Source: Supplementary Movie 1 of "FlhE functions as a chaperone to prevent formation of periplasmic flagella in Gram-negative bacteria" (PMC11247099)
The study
The authors delete flhE, which encodes a periplasmic protein of unclear function, in Salmonella enterica serovar Typhimurium, alone or with other flagellar genes, and test what this does to flagellum assembly, cell shape and viability.

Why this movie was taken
It looks at live cells of the strain PtetA-flhDC ∆flgHI ∆flhE. This strain lacks FlhE and also FlgI and FlgH, which form the P-ring (in the cell wall layer) and L-ring (in the outer membrane) around the flagellar rod. Flagellar genes are switched on by adding anhydrotetracycline (AnTc); filming was after 2.5 h of induction. The text describes the cells as being in liquid medium. Phase contrast only, no fluorescent marker, so flagella are not labelled. Three panels side by side show three example fields of the same strain; there is no control panel. 43 ms per frame, 100 frames, clock printed in ms (0 to 4257). Scale bar 10 µm.

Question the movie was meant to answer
What movement, if any, do individual cells of this strain show, and of what kind?

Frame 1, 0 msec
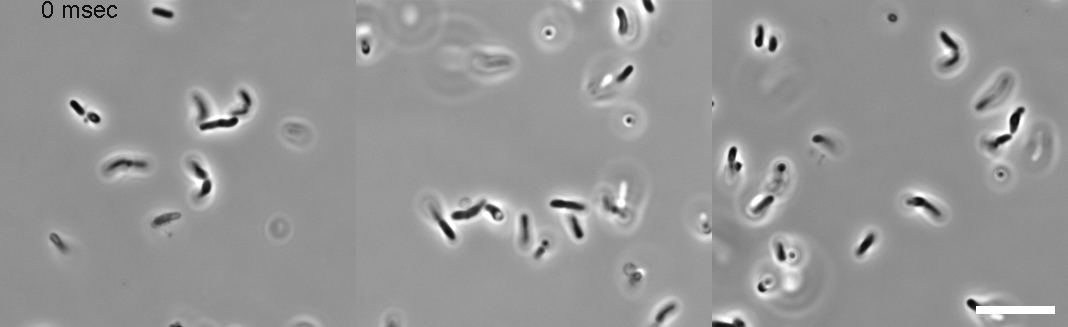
These Salmonella cells build flagella on command: anhydrotetracycline switches on flhDC, the master regulator, and flagellar parts are then made and exported in order. Normally an ion-driven motor in the inner membrane turns a rod across the periplasm. The P-ring and L-ring form a bushing around the rod through the cell wall and outer membrane, so that the hook and filament grow outside and the motor can push the cell through liquid. Without FlgI and FlgH that exit is missing, so ordinary swimming is not expected. The movie asks whether cells also lacking FlhE, a periplasmic protein, still move, and whether any movement is driven or merely Brownian drift.

After 2.5 h of induction the population is already mixed. Many cells are dense, phase-dark rods with apparently intact cytoplasm, several joined in pairs at a narrow neck as if dividing, but others are bent or kinked. A pale ring at the pole of one bent rod could be a swelling or an end tipped toward the viewer, and small round bodies could be upright rods, damaged cells or debris, since cells lie at different depths. Bending suggests a disturbed envelope, possibly from flagellar material trapped in the periplasm, but flagella are unlabelled and one frame cannot show motion.

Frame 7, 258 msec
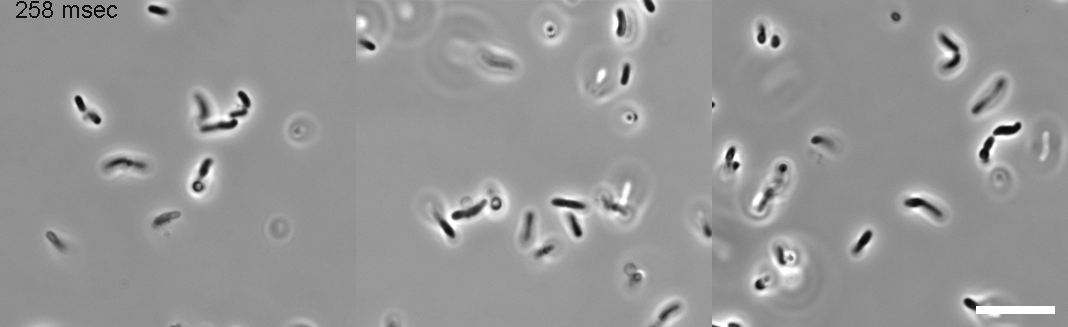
Some cells are turning vigorously without yet travelling far. Below the cluster in the left field, two rods joined at a narrow neck, probably a dividing pair, lie nearly in line at 43–86 ms, fold to a sharp V facing the opposite way by 129 ms, then point one half end-on by 215 ms. That could be a bent body rolling and tilting, or two halves moving about a flexible neck. In the middle field, a kinked cell beside a longer neighbour begins with one arm tipped toward the viewer, lies flat as a bent rod by about 86–129 ms, then stands on end at 215 ms. In the right field, a joined pair turns as though rolling about its long axis: the hooked outer end of its lower member comes into focus while both members swing round in profile. Most neighbours barely shift, which argues against flow, and Brownian rotation should be much slower for rods this size.

The turning is therefore probably motor-driven. Flagella rotating within the periplasm could twist the body, but external filaments or surface tethering remain possible.

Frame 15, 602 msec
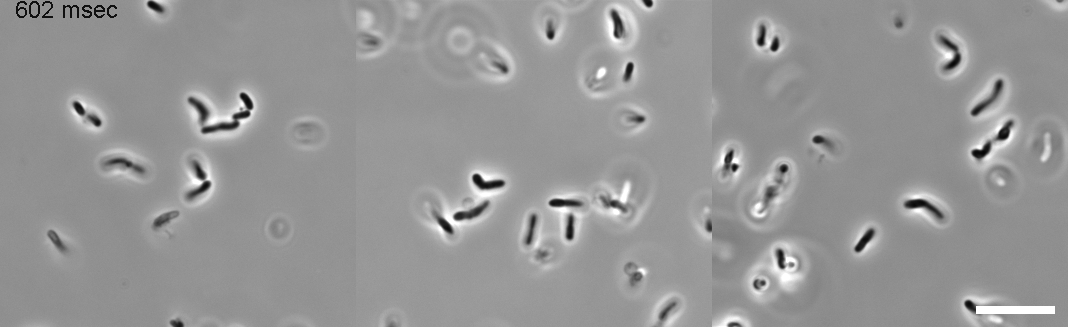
The kinked cell in the middle field is being rolled over by a sustained torque and has started to travel. It lies flat at 344–387 ms, is nearly upright at 473 ms and lies flat again at 559–602 ms, with its long and short arms now swapped across the line of its path. Its bend is about 105–110° each time, so a stiff body has made roughly half a turn in about 215 ms. At this scale viscosity stops a cell almost at once, so motors are probably still working. The cell meanwhile moves 2–3 µm away from its neighbour, at about 7–9 µm/s, and this travel weakens simple tethering.

The left-field pair opens from about 65° to 135° between 344 and 387 ms with both halves near full length in the focal plane, then straightens and folds to a V on the other side by 602 ms. A rigid V could not show both angles that way, so the neck is probably flexible. In the right-field pair, a small rounded knob stands out beside the lower member's outer pole at 301–344 ms, then moves out of view as the pair rolls. Two ring-like bodies in the middle field tip into rods, confirming they were upright cells. Many neighbours hardly move, so activity varies between cells.

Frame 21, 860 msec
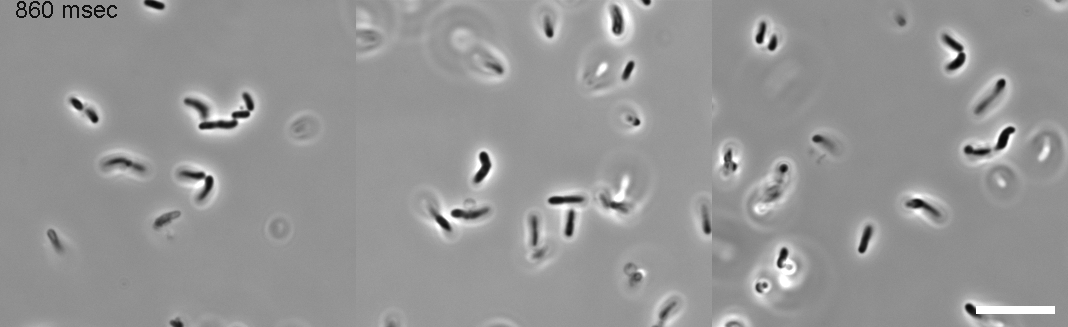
The kinked cell in the middle field is still rolling and is being carried steadily in one direction. Its longer arm tips out of the focal plane by 688 ms, one arm points end-on at the viewer at 774 ms, and by 860 ms the cell lies flat again with its bend intact and its pose mirrored. It moves a little over 2 µm, on nearly the same line as before, so since 258 ms it has gone over 5 µm. Small steps that add up in one direction are travel, not jitter, and Brownian drift would not keep a heading like this. Flagella confined to the periplasm could both turn and push a bent body, as they do in spirochaetes; short external filaments could do the same.

The left-field pair goes from one half end-on (688 ms) to a right angle (774 ms), nearly straight (817 ms), then a sharp V with a pinched apex, while its centre stays put. In the right-field pair, the knobbed end of the lower member lies in line with the body and in focus, and the long bent cell nearby begins to tilt. Most neighbours only rock slightly.

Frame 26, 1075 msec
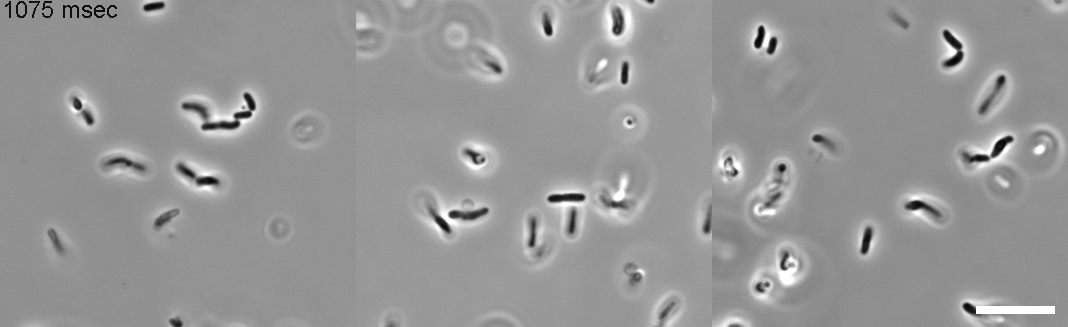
The kinked cell in the middle field keeps rolling and moving along its path. It lies flat until about 903 ms, tips one arm end-on toward the viewer by 989 ms, and still has that arm pointing at the viewer at 1075 ms. A slow-looking stretch is expected when an arm passes through end-on, so this need not mean that the torque falters. It advances another 1.5 µm or so, bringing its displacement to about 7 µm in 1.1 s, or 6–7 µm/s, while neighbouring rods stay within about 1 µm. A driven cell fits this; flow does not.

The left-field pair goes from a sharp V through an offset zigzag (903 ms), one half end-on (946 ms) and a right-angled V (1032 ms) to a wide, open angle by 1075 ms. Both halves are near full length at about 155° and again at about 95°, which strengthens the case for a flexible neck, probably a late septum, with each half possibly driven separately. In the right-field pair, the knobbed end rolls out of the focal plane, and a small upright cell tips into a rod. Most others only rock, so vigorous turning remains limited to a subset.

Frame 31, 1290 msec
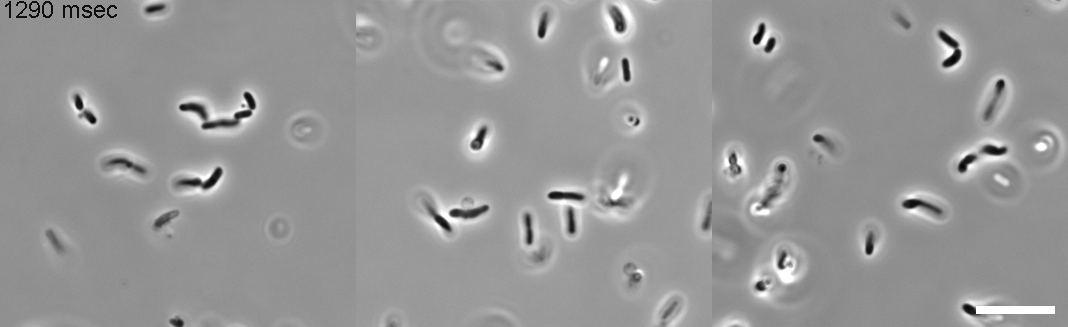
The kinked cell in the middle field continues to roll as it travels: it lies flat again at 1161–1204 ms, roughly 300 ms after last doing so. One arm is end-on at 1075 ms and the opposite arm by 1290 ms, while the kink persists, as expected of a stiff, bent body. Because a rolling bent body lies flat twice per turn, this is nearer two turns per second than three. It advances another 2 µm or more on its path, at about 10 µm/s.

In the left field, one half of the pair keeps roughly its orientation while the other points down (1118–1161 ms), passes through end-on (1204–1247 ms) and points up by 1290 ms. Rolling about the steadier half explains this sweep, although the neck may also bend. The pair's centre does not move on, so it may be stuck to the glass.

The right-field pair goes on rolling about its long axis as its knobbed end passes back through the focal plane and its wide V opens the other way, and it shifts about 1.3 µm with that end leading. Neighbouring cells mostly rock slightly, so the torque still appears to be generated cell by cell, with flagellar location unresolved.

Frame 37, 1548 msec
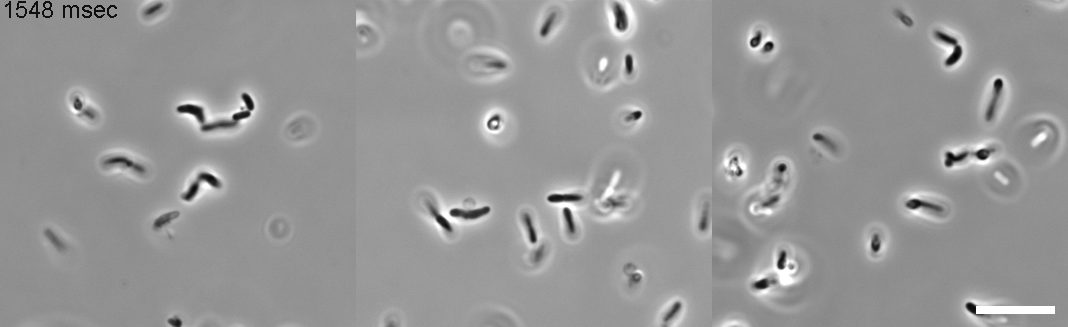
The kinked cell in the middle field keeps rolling while its path starts to curve. From one arm end-on at 1290 ms it lies flat as a clear L at 1376–1419 ms, tips to a compact ring by 1505 ms and stays nearly upright. The L shows the same bend of about 105°, as a stiff body would. It advances 2.5–3 µm, turning away from its earlier straight course, so rotation and travel stay coupled.

In the left-field pair, both halves now reorient: the V opens to a shallow zigzag at 1376 ms, one half goes end-on at 1505 ms, and an inverted V follows. Whole-body tumbling about a fixed spot, with some bending at the neck, fits this.

The right-field pair completes a roll. The rounded knob stands out beside its leading pole again at 1462–1505 ms, in the same pose as at 301–344 ms, so the pair turns about once a second as one rigid, corkscrew-like body. A feature that returns at the same point of the roll is probably a real part of that pole, a bulge or a sharply bent tip. The pair moves about 1.4 µm.

Several small cells tilt more slowly, which could be partly Brownian.

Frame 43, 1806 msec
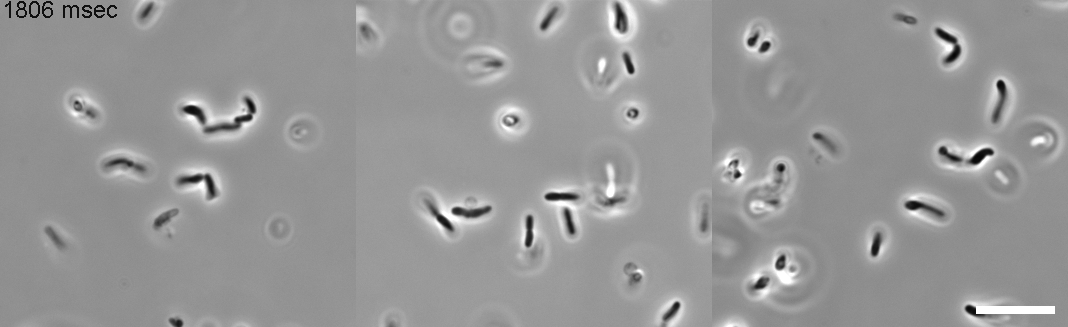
The kinked cell in the middle field makes another half-roll as it rounds its curve. It starts end-on at 1548 ms, lies flat as an obtuse L at 1634–1677 ms with its arms mirrored from the last flat pose, and tips back to a ring by 1806 ms. The mirror line between the two flat poses runs along its direction of travel, so the torque turns the body about its own path, like a propeller. It advances 2–2.5 µm.

The left-field pair also stays active: one half sweeps up by 1634 ms, passes end-on near 1763 ms and points down by 1806 ms, while its partner changes less. The angle between the halves goes from nearly straight to about 90° and back by 1677 ms with little foreshortening, which suggests bending at the neck as well as rolling.

In the right field, the pair rolls on into a wide, curved V. The knob is now lined up with the end of its member and looks like a bent, rounded tip. The pair shifts less than 1 µm.

The constricted cell in the middle field, probably dividing, turns gradually by only 15–20°, which Brownian rotation could explain. The contrast strengthens the case for a driven subset, but not for where its flagella lie.

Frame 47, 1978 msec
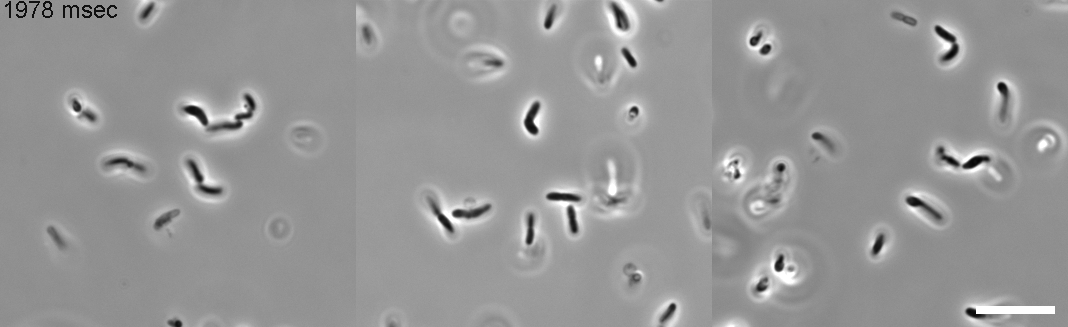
The kinked middle-field cell rolls back into profile as it travels: it is still upright at 1849 ms, a foreshortened V by 1892 ms and a flat, wide V by 1935–1978 ms. That is about 300 ms after it last lay flat, and again the pose is a mirror image across its path, so it has made half a turn and its motors are probably still energised. Its concave side faces roughly the way it is going. It moves 2–3 µm further round its curve, continuing a directed course.

The inverted V of the left-field pair straightens at 1892 ms, then reopens with the apex on the opposite side. Rolling can flip the apex this way, but the angle between the halves is about 120° before and 75° after, with both near full length, so the neck is probably bending too. In the right-field pair, the knob begins to part from the line of its member on the opposite side as that end leaves focus, as a knob fixed to the pole should when the pair rolls.

Most neighbours barely move, and where the flagella lie remains unseen.

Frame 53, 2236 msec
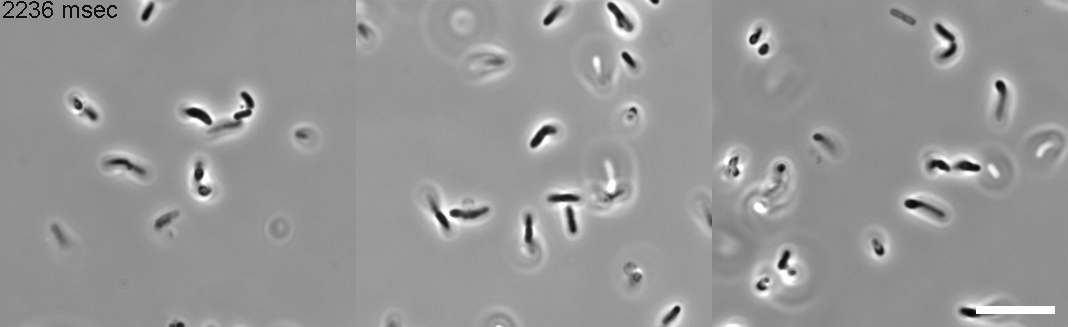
The kinked middle-field cell is rolling with its short arm pointing along its path, the clearest view yet of the axis its torque acts on. The long arm starts in profile, tips out of focus by 2021 ms, points end-on at 2064–2107 ms and swings down into profile on the opposite side by 2193 ms, while the short arm turns much less. The kink returns as an approximate mirror image, so this is about half a turn in 215–260 ms, close to two turns per second. The body moves about 2 µm while doing so and is curving back toward the cells it left, so turning and travel share roughly one axis.

In the left-field pair, the V tightens by 2107 ms, opens almost straight by 2193 ms, then both halves foreshorten with the lower one end-on. The change from about 75° to 165° in one 43-ms step, with neither half tipped far, again points to a flexible neck. The right-field pair rolls on, its knobbed end passing out of focus and back, and advances about 1.3 µm. A small right-field rod tips upright more slowly, perhaps by Brownian rotation. Flagellar location remains unresolved.

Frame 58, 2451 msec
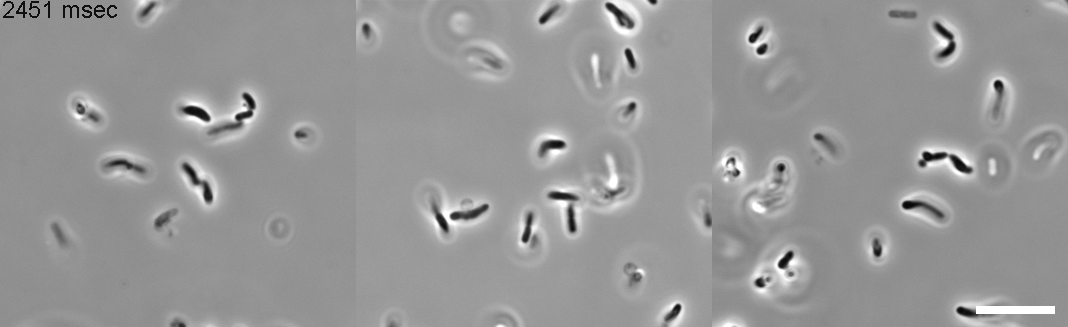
The kinked middle-field cell is tipped bodily on end and over, so the axis of its roll has shifted within its body. It goes from a flat bent rod at 2236 ms to a compact ring at 2322–2365 ms, then one arm emerges and it lies flat as an L by 2451 ms. Both arms foreshorten together, unlike the last roll about the short arm. The roll axis still lies close to the direction of travel, so the body is probably precessing, like a spinning top, as its course curves. It advances about 2 µm at roughly 9 µm/s.

The left-field pair flips fast: its apex points to one side at 2279–2322 ms, the halves nearly align at 2365 ms, the apex is sharp on the opposite side at 2408 ms, and the halves nearly align again at 2451 ms. The angle opens from about 73° to 158° in one frame with little foreshortening, so the neck is probably flexing rather than the whole V simply rolling.

The right-field pair finishes another roll: the knob stands out beside the leading pole at 2408–2451 ms, about a second after it last did. Most neighbours barely move, and flagellar location remains unseen.

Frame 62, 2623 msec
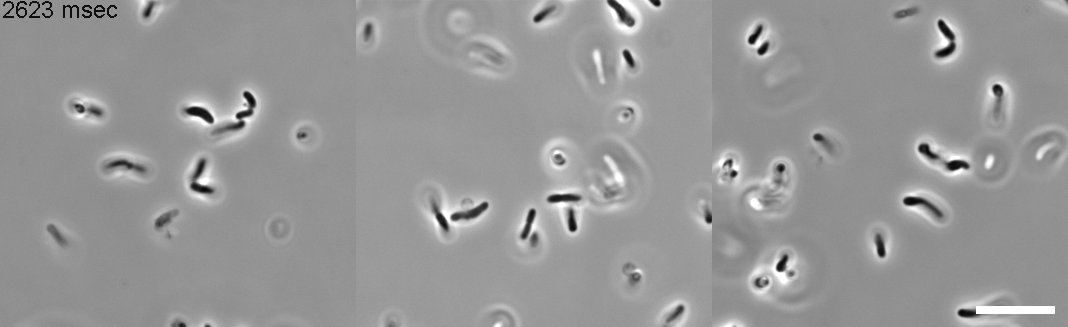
The kinked middle-field cell continues its roll, now with its arms leaving the focal plane one after the other. Both lie in profile as an L at 2494 ms, with the bend still about 110°; the long arm tips away by 2537 ms and points end-on at 2580 ms, then the short arm follows and the cell is a compact ring by 2623 ms. A rigid bent body whose roll axis drifts slightly would do this. It advances 1.5–2 µm, heading back toward the straight rod.

The left-field pair keeps flipping. Its V points one way at 2537 ms, passes nearly straight, and points the opposite way by 2623 ms. A reversal in 86 ms is far beyond Brownian rotation, but since the neck probably bends, these flips do not give a turning rate. In the right-field pair, the knob merges back into the outline of the leading pole as the body rolls.

Several small rods tilt more gently, possibly by Brownian rotation, while the straight rod near the kinked cell barely moves. Flagellar location remains unseen.

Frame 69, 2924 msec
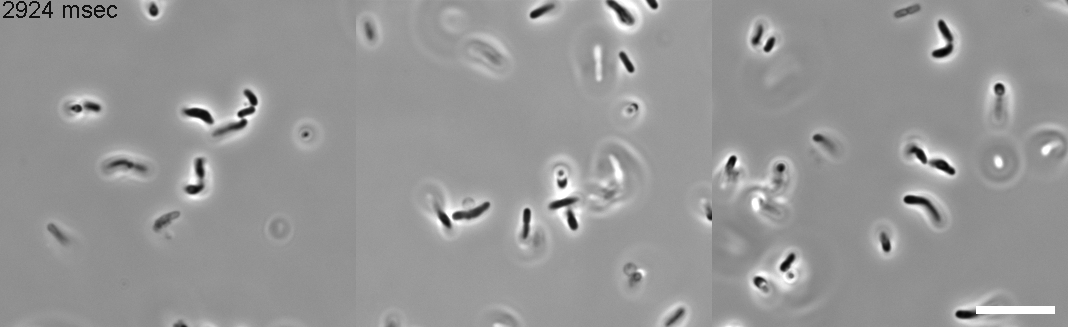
The kinked middle-field cell goes through another half-roll on its way back toward its neighbours, so its torque has still not run down. It starts as a compact ring at 2623 ms. One arm swings into profile while the other points end-on at 2709 ms, the bent body lies flat by about 2795 ms, and one arm is then end-on at 2881–2924 ms. It moves about 2.5 µm toward the straight rod, which turns by only 10–15°, a change that Brownian rotation or flow stirred by its neighbour could explain. Its whole course is now a curve, out, over and back, at about 9 µm/s.

The left-field pair moves in bursts. Its V opens gradually to nearly straight by 2752 ms, returns on the same side by 2838 ms, then reverses by 2924 ms, with its centre still in place. Wavering or reversing motor torque, or changes in how the two halves pull on each other, could explain this.

The right-field pair rolls on: its knob parts from the other side of the pole and blurs as that end leaves the focal plane. It advances about 1.2 µm. Flagellar location remains unseen.

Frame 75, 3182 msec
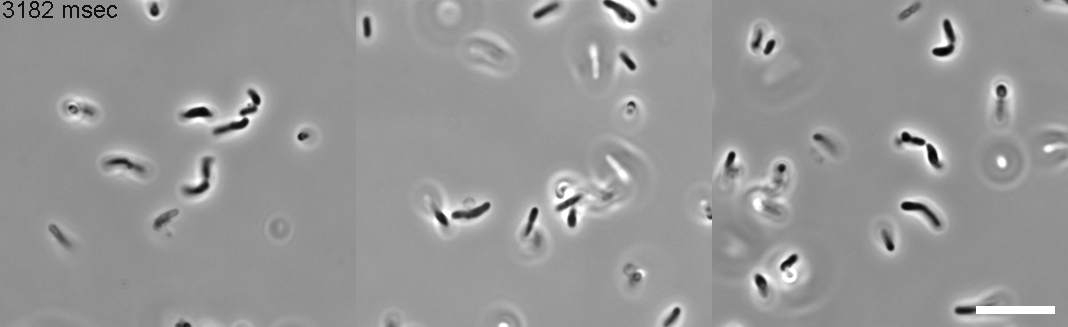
The kinked middle-field cell is still being rolled, by a torque that shows no decline. One arm points end-on at 2924–2967 ms, both arms lie in profile as an arch at 3053 ms, then focus passes from one arm to the other by 3139 ms, and the cell is a defocused ring by 3182 ms. Arms entering and leaving focus one after the other fit a rigid bent body turning through the focal plane. Its advance slows to about 1.4 µm as it closes on the straight rod. By now it has covered about 27 µm along nearly three-quarters of a circle some 5 µm in radius. The rod turns by about 15–20°, mostly as the arch closes in, so contact or stirred fluid could be moving it, though Brownian rotation is not excluded.

The left-field pair reaches its fastest burst: its apex flips sides between 3053 and 3139 ms and is back by 3182 ms. Both halves stay near full length, so bending at the neck probably contributes, and the movie is too slow to read direction. The right-field pair rolls on and advances nearly 2 µm. Flagellar location remains unseen.

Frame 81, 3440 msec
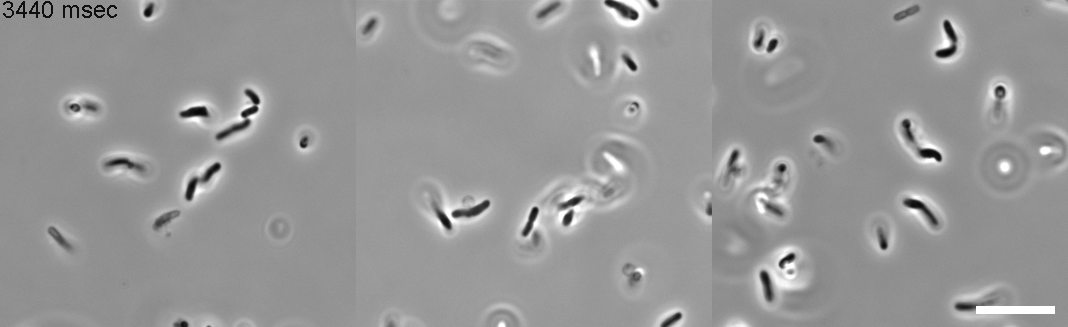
The kinked middle-field cell has reached its neighbours and its travel within the image plane nearly stops, at about 1 µm or less. It stays compact, its bright ring resolving into two dark spots, until about 3311 ms, then lays its arms out sideways from 3354 ms. By 3440 ms it is a blurred, elongated body beside the straight rod, which stays sharp. Earlier flat poses were mostly in focus, so its whole body has probably shifted in depth, perhaps by a few micrometres, as if passing over or under the rod.

In the left-field pair, the V opens partly and closes again on the same side by 3311 ms, reverses by 3354 ms and is nearly straight by 3440 ms. This stop-and-go pattern fits wavering torque better than a steady spin. In the right-field pair, the knob stands out beside the leading pole again by 3225–3311 ms, only about 0.8 s after its last appearance, so its roll is speeding up; both members then swing into a wide V as it continues. Other small rods tilt more gradually, as Brownian rotation could produce. Flagellar location remains unseen.

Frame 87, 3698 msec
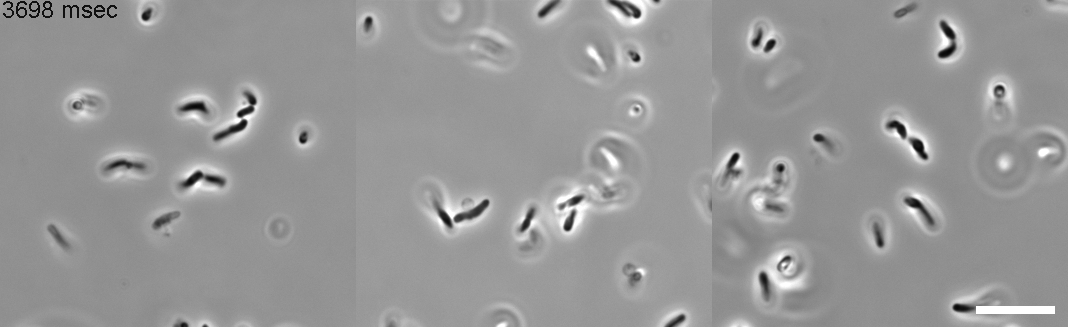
The left-field pair is still being turned hard by torque that gives it almost no travel. One half points end-on at 3483 ms, the pair makes a near right-angle V at 3526 ms and opens wide by 3569 ms. Both halves then partly foreshorten, a shallow V returns on the same side by 3655 ms, and the apex flips 43 ms later. Its centre stays within about 1 µm of one spot, so it is probably attached to the glass there. This uneven turning suggests wavering motor torque, and the range of angles fits a flexible, late-stage septum on top of rolling.

In the right field, the pair keeps rolling about its long axis: the knob leaves the focal plane on one side, the outer end returns as a hook, and the wide V closes toward a line. It moves about 1.2 µm, still with the knobbed end leading, and its heading has curved well round from its first course. A small bent cell tips upright.

I cannot follow the kinked middle-field cell securely among its partly defocused neighbours, so whether its torque continued is unclear.

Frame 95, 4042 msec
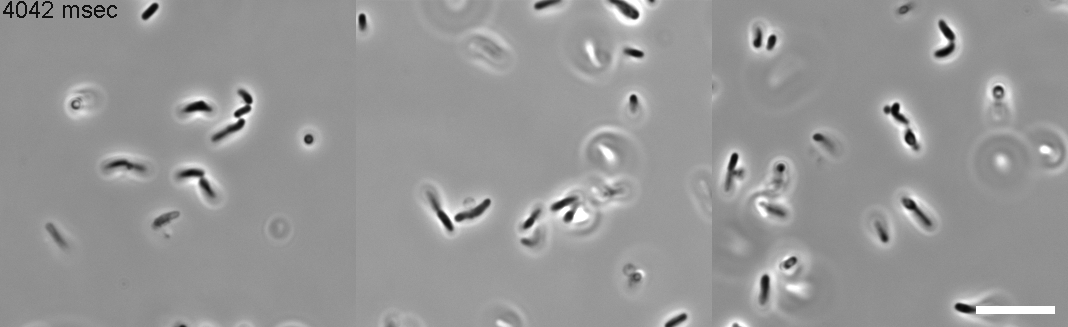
Torque is still whipping the left-field pair over without moving it along. One half passes end-on at 3827 ms while the other stays flat, and the apex lies on the opposite side by 3870 ms. The pair forms a right-angle L at 3913 ms, is nearly straight 43 ms later and by 3999 ms has its apex back on the original side. Its centre shifts by less than about 1 µm. The end-on passage shows that the body turns through depth, while the jump from about 100° to nearly straight with both halves long suggests that the neck bends as well.

In the middle field, a bright, defocused body appears on the far side of the straight rod and its companion. This could be the lost kinked cell passing at another depth, but its identity is uncertain.

The right-field pair completes its fourth roll since the knob first stood out: the rounded knob is clear of the leading pole by 3913–4042 ms, about 0.7 s after the last time, so the pair now turns about 1.4 times a second. It advances about 2 µm. Several small cells tip upright or flat over 200–300 ms, possibly by Brownian rotation. Flagellar location remains unseen.

